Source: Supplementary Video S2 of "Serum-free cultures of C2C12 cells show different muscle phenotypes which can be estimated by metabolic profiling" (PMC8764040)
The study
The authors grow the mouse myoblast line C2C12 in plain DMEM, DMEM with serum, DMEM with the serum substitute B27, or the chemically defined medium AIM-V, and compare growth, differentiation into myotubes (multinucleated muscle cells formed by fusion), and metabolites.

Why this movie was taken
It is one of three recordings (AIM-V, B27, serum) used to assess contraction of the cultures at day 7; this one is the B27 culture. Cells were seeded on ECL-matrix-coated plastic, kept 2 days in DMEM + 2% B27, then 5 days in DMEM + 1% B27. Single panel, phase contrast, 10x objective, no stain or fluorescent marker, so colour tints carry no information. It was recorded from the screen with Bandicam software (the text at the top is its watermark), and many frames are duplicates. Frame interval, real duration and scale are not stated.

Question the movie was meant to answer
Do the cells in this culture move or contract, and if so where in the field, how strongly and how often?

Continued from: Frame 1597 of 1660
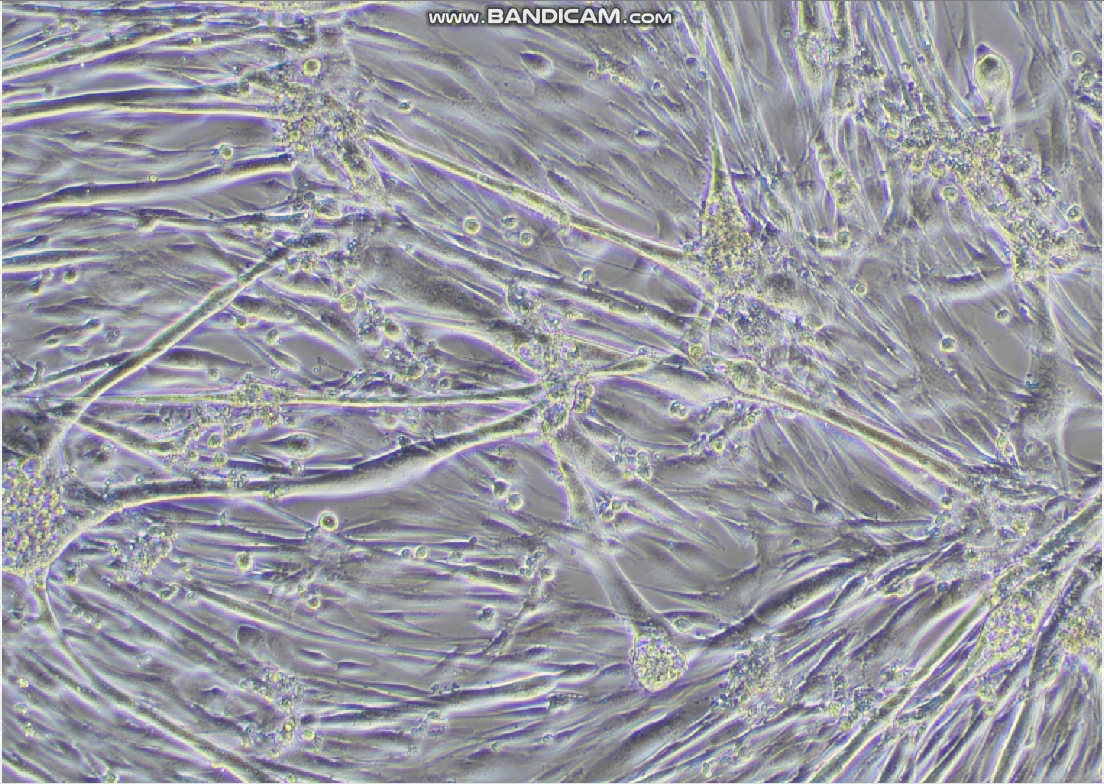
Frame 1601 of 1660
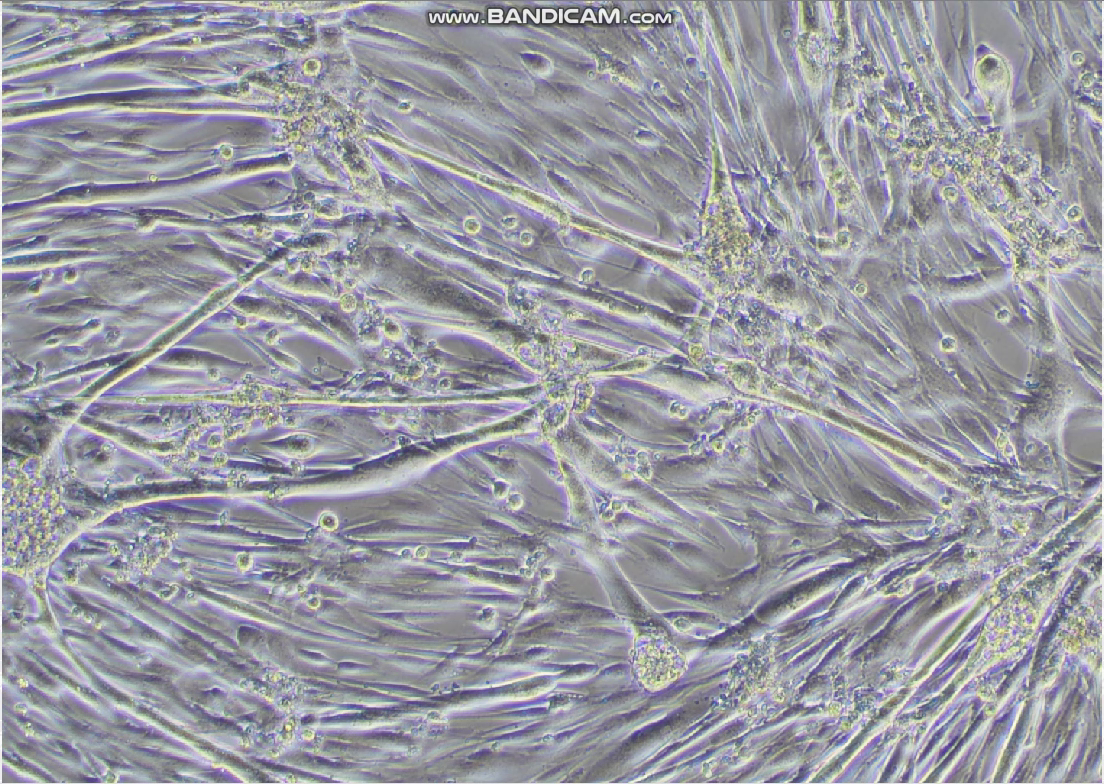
The culture stays at rest over these few frames, with no contraction I can establish. The thick oblique cell, the thin straight cable it crosses and the debris clinging to that cable all keep their places. The small differences along the oblique cell's edges are no larger than image flicker and show no consistent shortening. The central node, its short strand and the neighbouring granular mass also hold their resting outline.

Because these moments lie so close together, a full-strength twitch is unlikely to have been missed, although duplicate frames weaken that argument. The stillness fits passive elasticity and steady non-muscle actomyosin tension balancing across the anchors, with calcium probably held in the sarcoplasmic reticulum. It simply prolongs the pause that followed the last burst.

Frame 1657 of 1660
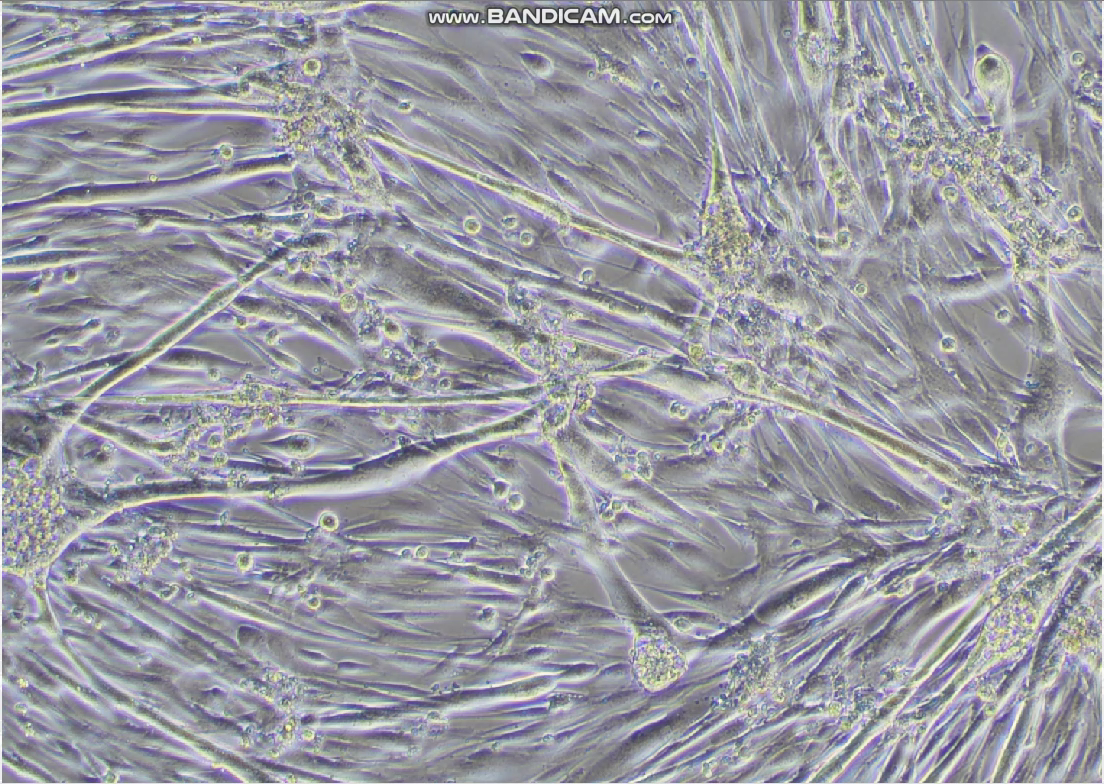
The active site breaks its long silence with two local twitches, near frames 1603 and 1639, and the culture ends the recording at rest. Each time the short strand and the node's edge jump toward the neighbouring granular mass, by nearly a tenth of the strand's length, and the mass moves about half as far toward them; most of the shift is undone within six to nine frames. The large granular clump at the curved cell's far end, the knob-ended cell and the loose round cells hold their places, so the wider group does not join in.

Across the recording, the B27 culture therefore contracts repeatedly but irregularly, in two patterns: a local twitch at this junction, and a less frequent network-wide contraction that pulls the node the other way. The first probably reflects spontaneous calcium release in one myotube or a small group, the second shared excitation of several linked myotubes. The last twitches are about as large as the first, so there is no sign of fatigue or loss of anchorage. Phase contrast shows displacement, not calcium or force, and the unknown frame interval prevents a rate in real time; calcium imaging would show which cells fire.

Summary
After seven days in B27, C2C12 cells form a network of long, probable myotubes joined at granular nodes over a carpet of thinner, probably unfused cells. In mature myotubes, depolarisation releases calcium from the sarcoplasmic reticulum and myosin pulls on actin; calcium reuptake and elastic tethers then restore length.

This network contracts repeatedly, in two patterns. In the local twitch, the edge of the central node and its short strand jump toward the neighbouring granular mass while the mass moves about half as far toward them. This occurs near frames 85, 136, 178, 292, 334, 511, 571, 640, 859, 913, 955, 1042, 1291, 1324, 1603 and 1639, and once more at 1255 on top of a wider contraction. In the network-wide contraction, near 682, 715, 745, 1216, 1252 and 1303, the node and strand are pulled the opposite way, and the large granular clump at the curved cell's far end, the tapered clump and thick cells at the field edge move in the same few frames. After each event the tissue returns to the same resting outline, so nothing suggests progressive contracture or detachment.

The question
Yes, cells in this culture contract. The movements centre on the central node and its connections, and in the wide events reach clumps and thick cells across about half the field; the crowded cells on the opposite side and the loose round cells stay still. Shifts reach nearly a tenth of the strand's length, far above image variation; force itself is not measured. The local site twitches about 17 times and the wider group 6 times in 1660 frames. A pull develops within about three frames and mostly recoils within six to ten. Firing is irregular, with gaps between local twitches of roughly 30 to nearly 280 frames and a tendency to come in groups. The frame interval is not stated, so no rate per second can be given, and very weak or very brief twitches could be missed. The paper's AIM-V and serum recordings show a steadier beat, about every 10 and 12 frames of their own files, at the most active spots, so irregular grouping is a feature of this field, though one field cannot stand for the medium. A slow, uniform shift of the whole image over the recording is drift, not cell movement.

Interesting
1. Separate sites contract together in the wide events, within the three-frame sampling, while the local site usually fires alone. Shared excitation through fused branches or electrical coupling is likely, since cultured rat myotubes show near-synchronous bursts attributed to one or the other (PMC5095645); mechanical pulling could add to it. I am confident of the synchrony and unsure of the cause. Calcium or voltage imaging with a gap-junction blocker would test it.

2. The strand is dragged, not shortening: it keeps its length in both patterns, and in local twitches the tissue converges between its far tip and the granular mass. Debris on the straight cable slides with the node, so force passes through attached cells that probably do not contract. Confidence is fairly high for the movement, lower for which cell pulls. Cutting one cable by laser, or staining the field for sarcomeres afterwards, would identify it.

3. Many similar thick cells never move on their own. They may lack the trigger or mature sarcomeres; C2C12 myotubes rarely contract robustly on their own in conventional culture (PMC4650824). Electrical pacing with calcium imaging, then α-actinin staining of the same field, would separate these.

4. Thick cells end in granular clumps, one in a compact knob. These may be retracted ends, dying cells or trapped debris. C2C12 myotubes on ordinary dishes often detach after 7 to 10 days because of spontaneous contraction (PMC6555731), but no detachment is seen here, so the cause is a guess. Viability dyes and earlier time-lapse would test it.

